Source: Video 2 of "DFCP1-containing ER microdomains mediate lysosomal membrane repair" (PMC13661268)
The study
The authors damage lysosome membranes in cultured human cells with chemicals or bacteria, film fluorescently tagged proteins and lipid probes, and test which lipids and endoplasmic reticulum (ER) proteins take part in the cell's response.

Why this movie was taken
It belongs to the first experiments, which look at the lipid phosphatidylinositol 3-phosphate (PI3P). U2OS cells transiently express GFP-ER-FYVE-WDFY1, a GFP-tagged PI3P probe that also carries an ER-targeting part, so that it can report low levels of PI3P on ER membranes. The cells are treated with 250 µM LLOMe, a compound that rapidly and specifically damages lysosome membranes; the caption says the treatment is indicated in the video. There is one panel, in inverted greyscale: darker means more probe signal. Lysosomes are not labelled separately. Images were taken every 20 s on a DeltaVision OMX V4 microscope. The caption gives 30 min in total; the printed clock runs from 00:00 to 21:00 (read as min:s). Scale bar 5 µm.

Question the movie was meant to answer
Does the distribution of the ER-targeted PI3P probe change after LLOMe is added, and if so when, where and in what form?

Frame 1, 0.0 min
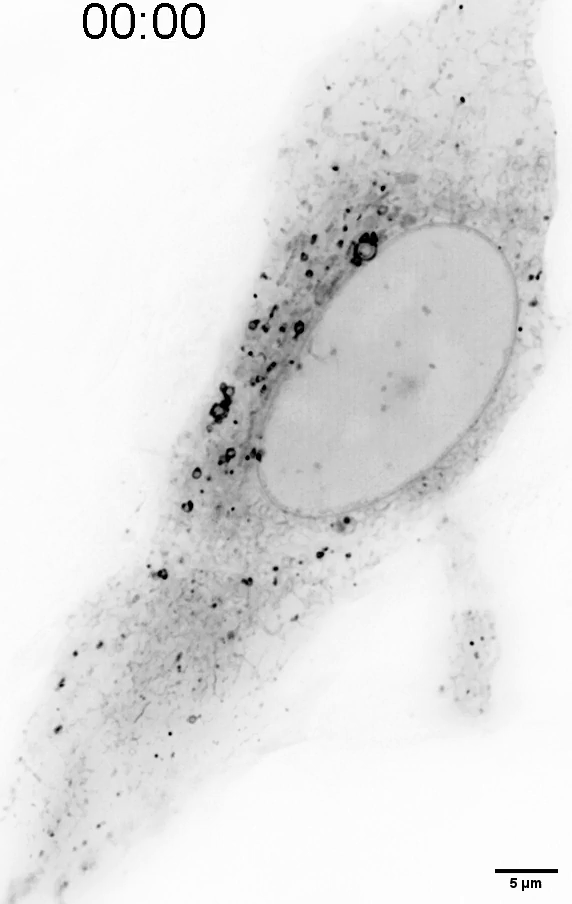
This U2OS cell carries a sensor for PI3P, a lipid made mainly by the kinase VPS34. PI3P is normally concentrated on early endosomes, where it recruits FYVE-domain proteins that govern tethering, fusion and sorting. The ER usually has very little, although in starved cells PI3P patches there help build autophagosomes. Coupling a FYVE domain to an ER-targeting part keeps the probe near ER membranes, so that even a small local rise in PI3P could gather it into visible structures.

At this first time point the probe is divided between two pools. The strong pool marks small puncta and rings with pale lumens, many clustered along one side of the nucleus and others scattered into the cell's extensions. These are most likely PI3P-rich endosomes, including an enlarged one about 2 µm across, pressed against the nucleus with smaller vesicles around it. The weak pool traces the nuclear envelope and fine peripheral tubules, as expected for ER with little PI3P.

LLOMe enters lysosomes, where cathepsin C converts it into membrane-disrupting polymers. No treatment label is shown yet, so I take this as the baseline. Since lysosomes are unlabelled, the test is whether probe leaves these pools or builds up on new structures after damage.

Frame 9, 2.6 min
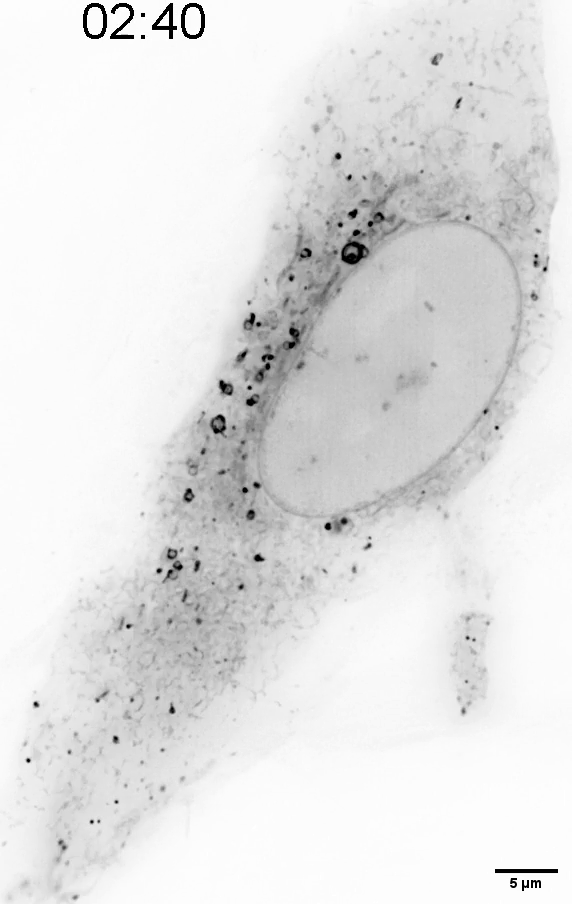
The endosomes are trafficking and remodelling, but the probe stays in the same two pools, so no PI3P response to damage is visible. Puncta and rings change position between time points 20 to 40 s apart, as expected for vesicles carried along microtubules by dynein and kinesins. Within the first minute, a few thin, curved tubules carry strong probe signal beside the nucleus, then are gone by 1:20. They are probably sorting tubules drawn out from endosomes to recycle cargo, although vesicles lined up in a row could look similar.

The enlarged endosome against the nucleus persists while its small neighbours rearrange. Another cluster alongside the nucleus resolves into separate rings. Some vesicles may have fused, but moving apart or out of focus would look the same.

The ER network and nuclear envelope remain faint, without new probe patches. With no treatment label yet, this still reads as baseline, and shows that moving puncta or brief tubules alone cannot count as a damage response.

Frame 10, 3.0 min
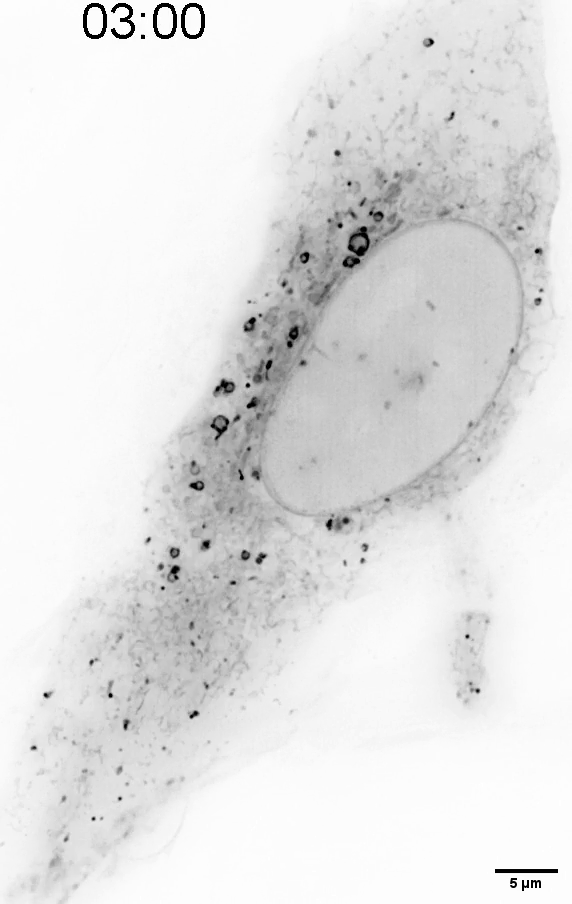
The endosomes are still sorting and moving membrane, and the cell shows no clear PI3P response to damage. Beside the nucleus, one ring about 1 µm across bears dense spots on its rim and a short stalk, already faintly present 20 s earlier and now plainer. It is probably an endosome drawing out a recycling tubule, though a small vesicle docked to it could look the same.

The enlarged endosome against the nucleus now shows a clearer lumen, with a smaller vesicle next to it. The two may have overlapped before, so this could be a simple rearrangement or a slight focus change rather than budding.

Some faint, rounded patches of probe lie among the perinuclear ER, but they are weak and similar ones were present before. The peripheral ER and nuclear envelope remain faint. Still without a treatment label, the probe's main pool remains on endosomes.

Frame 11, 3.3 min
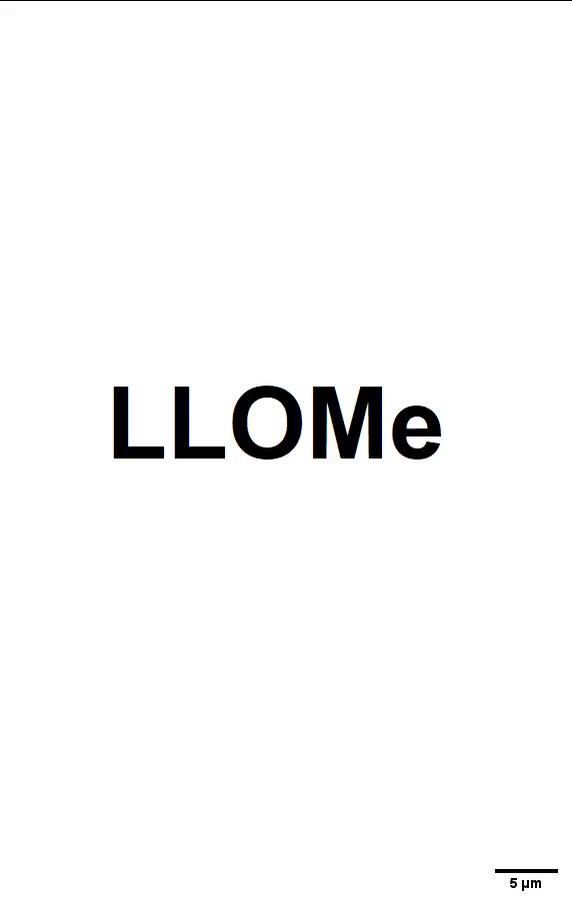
The cell now meets LLOMe: a title card replaces the image, so no cellular response can be read at this step. It confirms that everything up to 3:00 was baseline, with PI3P probe mainly on endosomes that were already moving and drawing out short tubules, and only faint probe on the ER and nuclear envelope.

In other cells, LLOMe permeabilises lysosomes within minutes once cathepsin C has polymerised it. Protons and calcium leak out, ESCRT proteins gather on the damaged membrane, and the kinase PI4K2A makes PI4P there, which draws in ER contacts. Whether PI3P also rises at the ER is what this cell can now test. A real response should appear as new, lasting probe patches or rings beyond the existing endosomes. Without a lysosome marker, their shape alone will not show whether they lie on ER touching lysosomes or on the lysosomes themselves.

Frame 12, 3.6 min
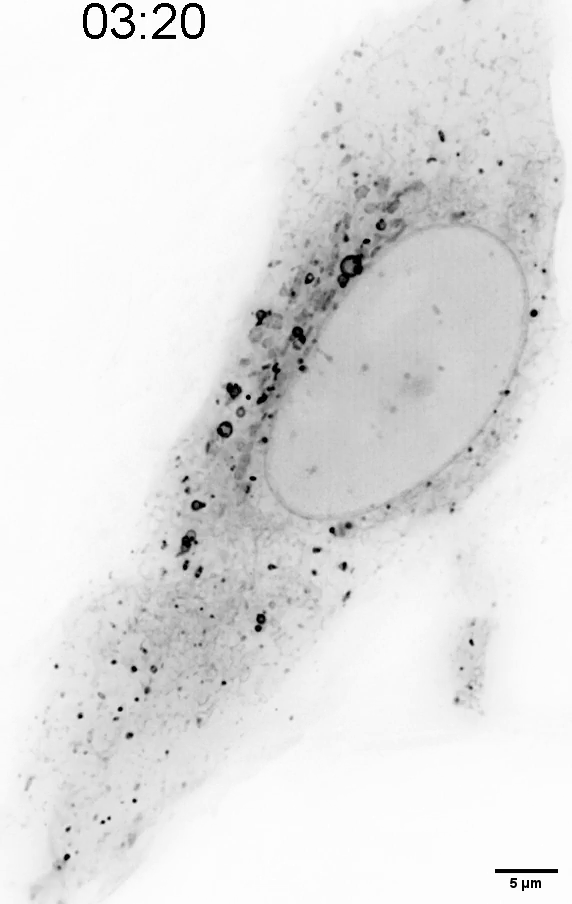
At 3:20 on the movie's clock, in the first image after the LLOMe card, the cell shows no clear PI3P response. The strong probe signal is still on endosomes: the enlarged one remains pressed against the nucleus with small vesicles attached, and other rings and puncta line the same side. Peripheral ER tubules and the nuclear envelope stay faint. LLOMe must still enter lysosomes and be polymerised by cathepsin C, so damage has probably only begun, if at all. The persisting endosomes also suggest that adding the drug did not grossly disturb trafficking.

The faint, rounded bodies among the perinuclear ER, some about 1 µm across, resemble those noted before treatment, so I do not count them as new. They could be ER around other organelles, or lysosomes holding some degraded probe. If the latter, leakage of acid could brighten quenched GFP inside them without any PI3P being made, so a later rim would be better evidence than a filled body.

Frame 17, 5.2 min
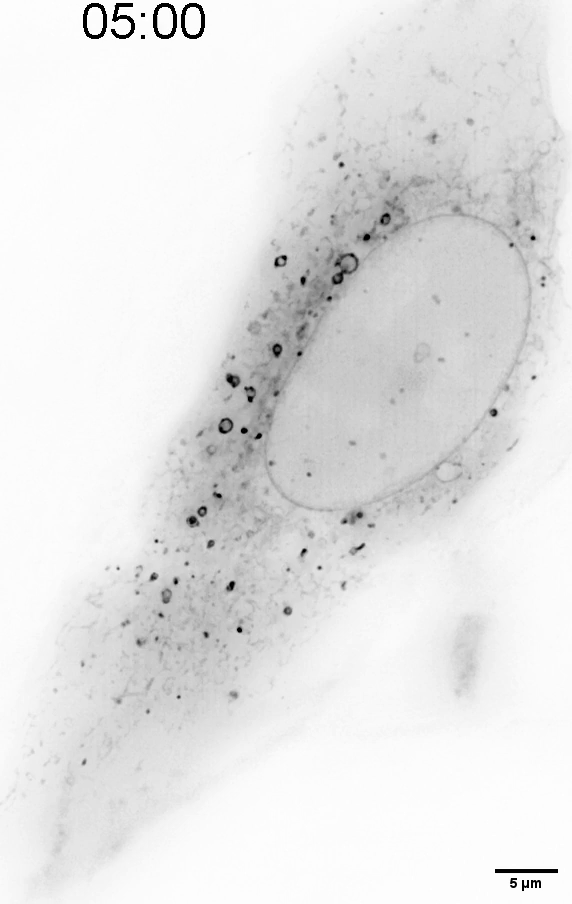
The cell may be starting to respond to LLOMe: a few large, thin-rimmed vesicles appear apart from the strongly labelled endosomes. The clearest, about 2 µm wide, is seen beside the nucleus, on the side opposite the main endosome cluster, by 4:20 and persists to 5:00. Fainter rings show near the adjacent cell edge and over or under the nucleus.

Their pale lumens suggest fluid-filled compartments that exclude cytosol, possibly damaged lysosomes swelling osmotically. The rims are only about as strong as the nuclear envelope, so they could carry a little PI3P or simply be ER pressed around a vacuole. Swollen endosomes are also possible, so this is not yet evidence of new PI3P.

The strong probe pool stays on endosomes, including the enlarged one against the nucleus. Fewer puncta are visible in the lower extension, but that region blurs as focus shifts, so I do not read this as PI3P loss. Lasting, darkening rims would strengthen the case for a response.

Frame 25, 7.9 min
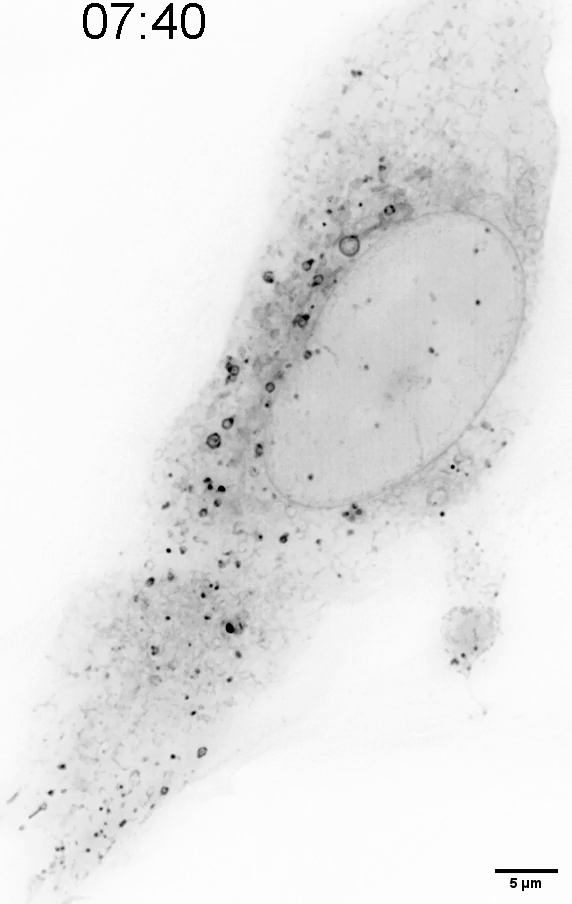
The cell now gives a first candidate response, about two minutes after LLOMe: in the lower extension, a small punctum seen at 5:00 becomes a compact body against a faint, rounded structure by 5:40. Its dense area then grows steadily, from about 0.2 to 0.45 µm² by 7:40. This growth continues before and after the focal plane shifts at 6:40, so focus alone does not explain it. PI3P may be building up there and holding FYVE probe, but merging endosomes or GFP brightening inside a leaky lysosome could also give a filled body.

The pale vacuole opposite the main endosome cluster narrows to a wedge by 5:40, before that shift, and smaller rings take its place. One has a dense punctum docked on it by 7:00, although the ring's own rim stays no stronger than the nuclear envelope. Other faint rings, roughly 1 µm wide, become plain only as focus shifts at 6:40, so I do not count them as newly formed.

The same shift brings ER tubules and many puncta in the lower extension back into view within 20 s, so PI3P had not been lost there. The enlarged endosome persists with a thinner rim, and other endosomes still carry dense spots, so endosomal PI3P and trafficking appear largely intact.

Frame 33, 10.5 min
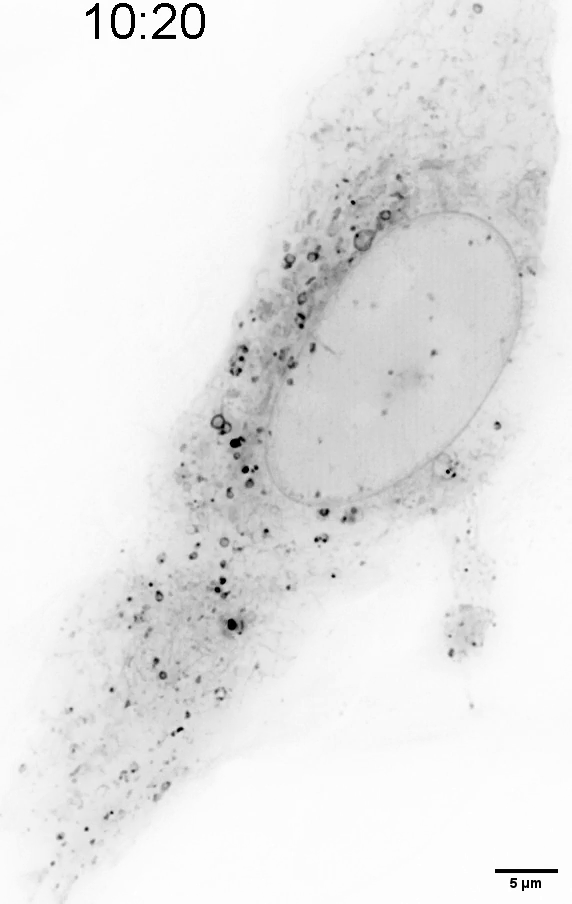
The response now reaches a second kind of site, about six minutes after LLOMe: compact structures with unusually dense probe form among the endosomes beside the lower nucleus. Puncta already clustered there become denser by 9:00, and one is a filled, curved body at 9:20. Dense bodies approaching 1 µm remain there at 10:20, near the neighbouring rings. Their signal far exceeds the ER background, so PI3P may be concentrating locally, recruiting more FYVE probe. Yet they arise from existing puncta, so endosomes clustering or fusing would also fit.

The earlier body in the lower extension stays in place, very dense and nearly 0.6 µm² by 9:20, so a lasting build-up is now seen at two sites. Along the nuclear edge opposite the main cluster, the punctum docked on a pale ring is joined by others, making a group of about three by 10:00. A curved body in the extension at 10:00 is reduced to small puncta by 10:20, so not all are lasting.

The perinuclear ER also shows more distinct small, rounded bodies by 10:00, but focus changes again then, so their increase is uncertain. The enlarged endosome persists, while the nuclear envelope and ER tubules stay faint: the probe has not moved broadly onto ER.

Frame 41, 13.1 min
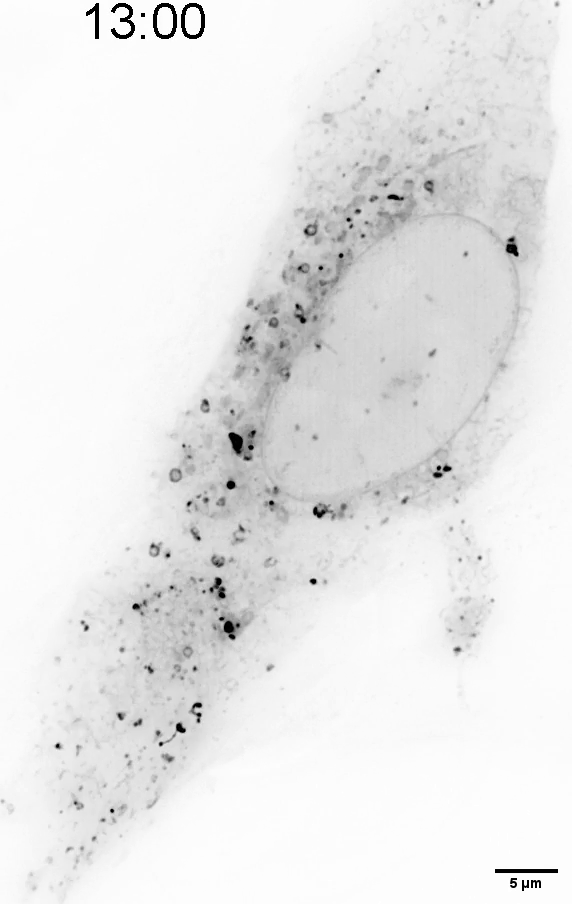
The cell's response now spreads: almost ten minutes after LLOMe, dense, lasting probe bodies have formed at several sites. Beside the lower nucleus, the body seen at 10:20 lengthens from 10:40, apparently incorporating adjacent puncta, and is an irregular mass nearly 2 µm long by 13:00. Another appears along the opposite nuclear edge by 12:20 and thickens, and a dense ribbon lies near the upper nucleus. The puncta on the pale ring under the nucleus enlarge and begin to join. In the lower extension, the first body persists while others form near it, one with a thin tail.

Their persistence and spread make focus shifts an unlikely sole cause. PI3P is probably being made or concentrated locally, but the lobed shapes also suit endosomes clustering, perhaps helped by a probe that can bind both ER and PI3P. GFP brightening in leaky lysosomes remains possible too.

The enlarged endosome loses most of its rim signal between 10:20 and 10:40. A pale, rounded body remains at about the same place for another minute and then fades, while nearby rings stay sharp. Loss or conversion of its PI3P is therefore likely, though it could also have sunk out of focus. The nuclear envelope stays faint, so the change remains confined to discrete sites.

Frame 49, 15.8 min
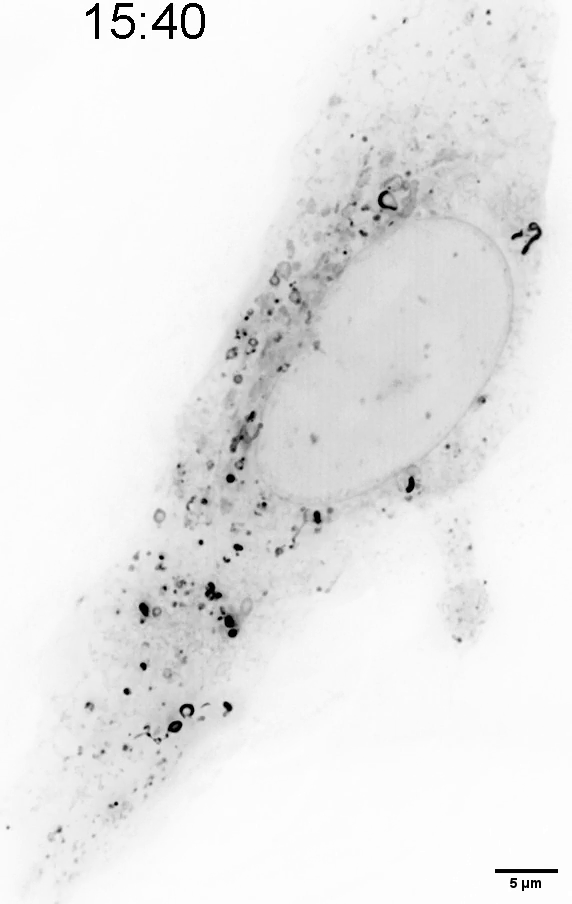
About twelve minutes after LLOMe, the cell is shaping its probe-rich bodies into curved membranes. Near the upper nucleus, one alternates between a C about 1.5 µm wide and a compact or filled form, as a cup would when tilting, though remodelling could do the same. Along the opposite nuclear edge, another opens into a loop, then becomes a hooked ribbon by 15:40. At the lower pole of the nucleus, a cluster of dots opens into a C at 14:00. In the lower extension, several bodies now form thick-rimmed rings and arcs, although the first one stays filled. Where the probe follows membrane rather than filling a lumen, GFP brightening inside leaky lysosomes is a weaker explanation.

Under the nucleus toward its opposite edge, the puncta that had gathered on a pale vesicle merge, and by 14:00 a single dense cap holds to it. It could be PI3P-bearing ER embracing a damaged lysosome, but without a lysosome marker an endosome is as likely, perhaps zippered to ER by the probe itself. Omegasome-like membranes, the PI3P-rich ER sites of autophagosome formation, would also fit.

The mass beside the lower nucleus opens into an elongated loop by 14:40 and then weakens, so individual structures can disperse or leave focus. The nuclear envelope stays faint.

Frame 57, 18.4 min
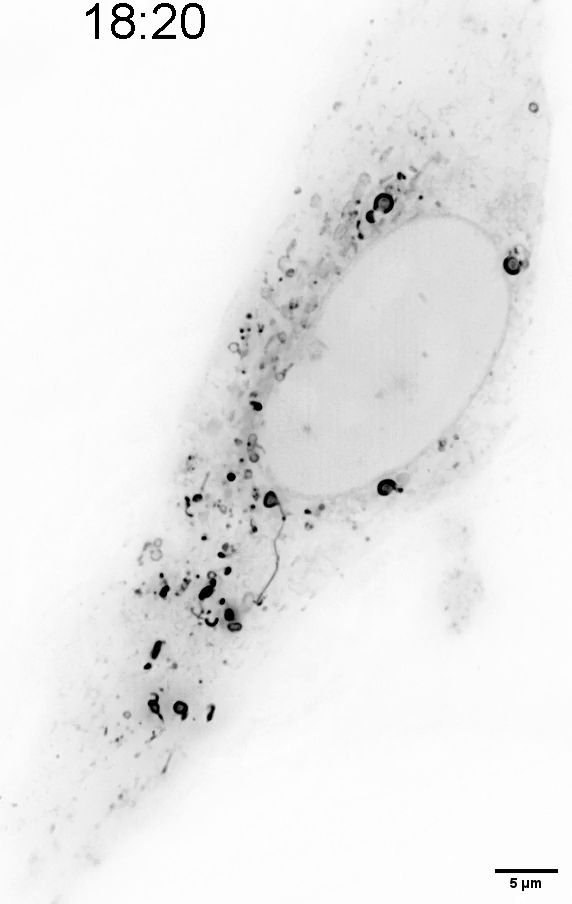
Almost fifteen minutes after LLOMe, the cell is curling several of its probe-rich membranes into rings, but their closure is not yet stable. The C near the upper nucleus becomes a thick ring, about 1.5 µm wide, by 17:00, then shows a gap as a horseshoe from 17:40 to 18:20. At the lower pole of the nucleus, a hooked ribbon at 16:00 is a ring by 17:20, still tethered for a time to a dense strand. The nearby cap thickens and is a notched ring by 17:40. The ribbon on the opposite nuclear edge passes through fragments and a C before forming a ring at 18:20. Such curling at several sites suits PI3P-bearing ER or an omegasome curving around a damaged lysosome, though neither cargo nor membrane identity is shown. Reopening, or a cup turning in view, argues against irreversible wrapping. Merged, flattened endosomes remain possible.

A thin tubule from the pole structure reaches about 6 µm at 16:00, shortens to roughly half that, then extends to 7–8 µm, often tipped by a punctum. A motor probably pulls it along microtubules; it may be ER, endosomal or lysosomal.

In the lower extension, rods and arcs join the rings while small puncta thin out, perhaps by incorporation, though focus also shifts. The nuclear envelope stays faint.

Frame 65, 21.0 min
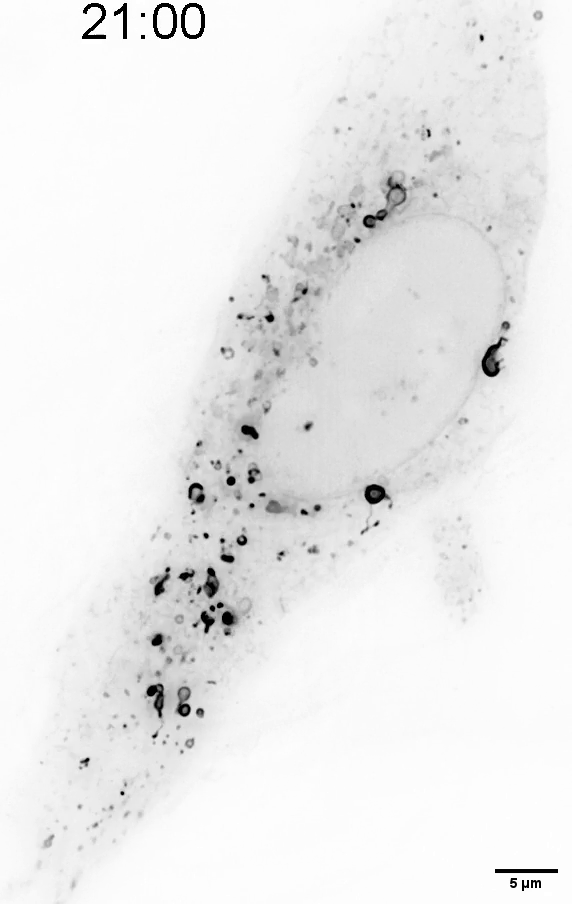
Nearly eighteen minutes after LLOMe, the cell keeps its local PI3P response but continually remodels the membranes carrying it. The ring on the opposite nuclear edge slides about 8 µm along the nucleus, most of it between 18:40 and 19:00, so it is probably motor-driven. It changes meanwhile to a C, a broken loop and a hooked body trailing beads. The notched ring that began as a cap under the nucleus closes by 19:00, shows a notch again at 19:20–19:40, and is closed from 20:20. Closure is therefore reversible, or partly a matter of viewing angle.

Not every site holds its probe. The ring at the lower pole blurs into a faint body from 19:20, by leaving focus, losing PI3P or both. The upper ring closes again by 19:20, then draws out a stalk at 20:00, and by 21:00 its rim is thin and pale while small dense rings lie beside it. It may be shedding membrane or losing PI3P, though tilt could contribute. The long tubule kinks, shortens and is gone by 21:00, while the former cap extends one of about 3 µm. Such tubules suit endosomes, but damaged lysosomes also tubulate in other cells (PMC12459091).

Overall, PI3P probe gathers first at one site within about two minutes of LLOMe, at more from six minutes and widely by ten, without spreading through the ER. Whether these sites are ER, lysosomes or endosomes needs markers.

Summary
PI3P normally marks endosomes, while the ER has little. Before LLOMe (0:00–3:00), the ER-targeted probe lay strongly on moving rings and puncta, probably endosomes, and faintly on ER tubules and nuclear envelope. LLOMe, which cathepsin C converts into membrane-disrupting polymers in lysosomes, was added before 3:20. The first lasting change came about two minutes later: a punctum in the lower extension became a dense body by 5:40 and grew steadily to about 0.6 µm² by 9:20. From 7:00, dense puncta also gathered on a pale ring under the nucleus. More dense bodies formed beside the lower nucleus from 9:00, and by 13:00 at several sites. Meanwhile an enlarged endosome lost most of its probe by 10:40. Between 13:20 and 18:20 many bodies became cups, ribbons and thick rings, some with thin tubules. They kept moving, opening and closing until 21:00, and some faded. The likely process is local PI3P production or gathering of PI3P-bearing membrane, perhaps ER contacting damaged lysosomes. Endosomes clustering or fusing, or being tethered to ER by the probe, remain possible in this cell.

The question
Partly answered. The probe's distribution does change: one dense body by 5:40, more from 9:00, several sites by 13:00, and cups or rings from about 14:00 to 21:00. They lie beside the nucleus and in the lower extension, with no general rise over the ER or nuclear envelope. Densely labelled area falls after LLOMe, partly through focus, to about 6 µm² at 7:40, then rises to about 20 µm² at 21:00 although the cell bleaches. Comparing 0:00 and 7:40 with 13:00 and 21:00 shows this best. Where the PI3P sits is not answered here, because no organelle is separately marked. The study's companion movies help. With lysosome markers, the same probe forms arcs around LAMP1 bodies that have lost LysoTracker, several minutes after LLOMe, and these fade within tens of seconds of SAR405, a VPS34 inhibitor; with the ER marker VAPB, probe and VAPB build up together on such lysosomes. SAR405 also removes the puncta of an undamaged cell. These support VPS34-made PI3P at ER around damaged lysosomes, but do not identify each structure in this cell. One cell, with three minutes of baseline, no vehicle control and shifting focus, cannot prove cause. The clock stops at 21:00, so resolution is not seen.

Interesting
First, sites respond unevenly: one starts within about two minutes, most after six to ten, and only about a dozen bodies exceed 0.5 µm² at 21:00, although a U2OS cell usually has many more lysosomes. PI3P may mark lysosomes only once badly damaged, or several may cluster. Low confidence; film the probe with LAMP1, galectin-3 and an ESCRT marker.

Second, rings reopen into cups and extend tubules, as near the upper nucleus at 17:00–18:20 and under the nucleus at 19:00–21:00. The membranes may be dynamic contacts, or endosomes or lysosomes sorting membrane; tilting may explain some reopening. Shape change is fairly certain, identity is not; use fast 3D imaging with ER, EEA1 and LAMP1 markers, then correlative electron microscopy.

Third, the enlarged endosome loses probe while other sites gain it: its rim weakens by 4:20 and drops sharply at 10:20–10:40, leaving a pale body. Damage may draw probe or PI3P away from endosomes, or this endosome may simply mature or leave focus. Low confidence; follow EEA1 and a PI(3,5)P2 probe, with and without LLOMe. The fading of peripheral ER needs no such transfer, since it falls by about 40% in step with the nuclear interior, as bleaching would.

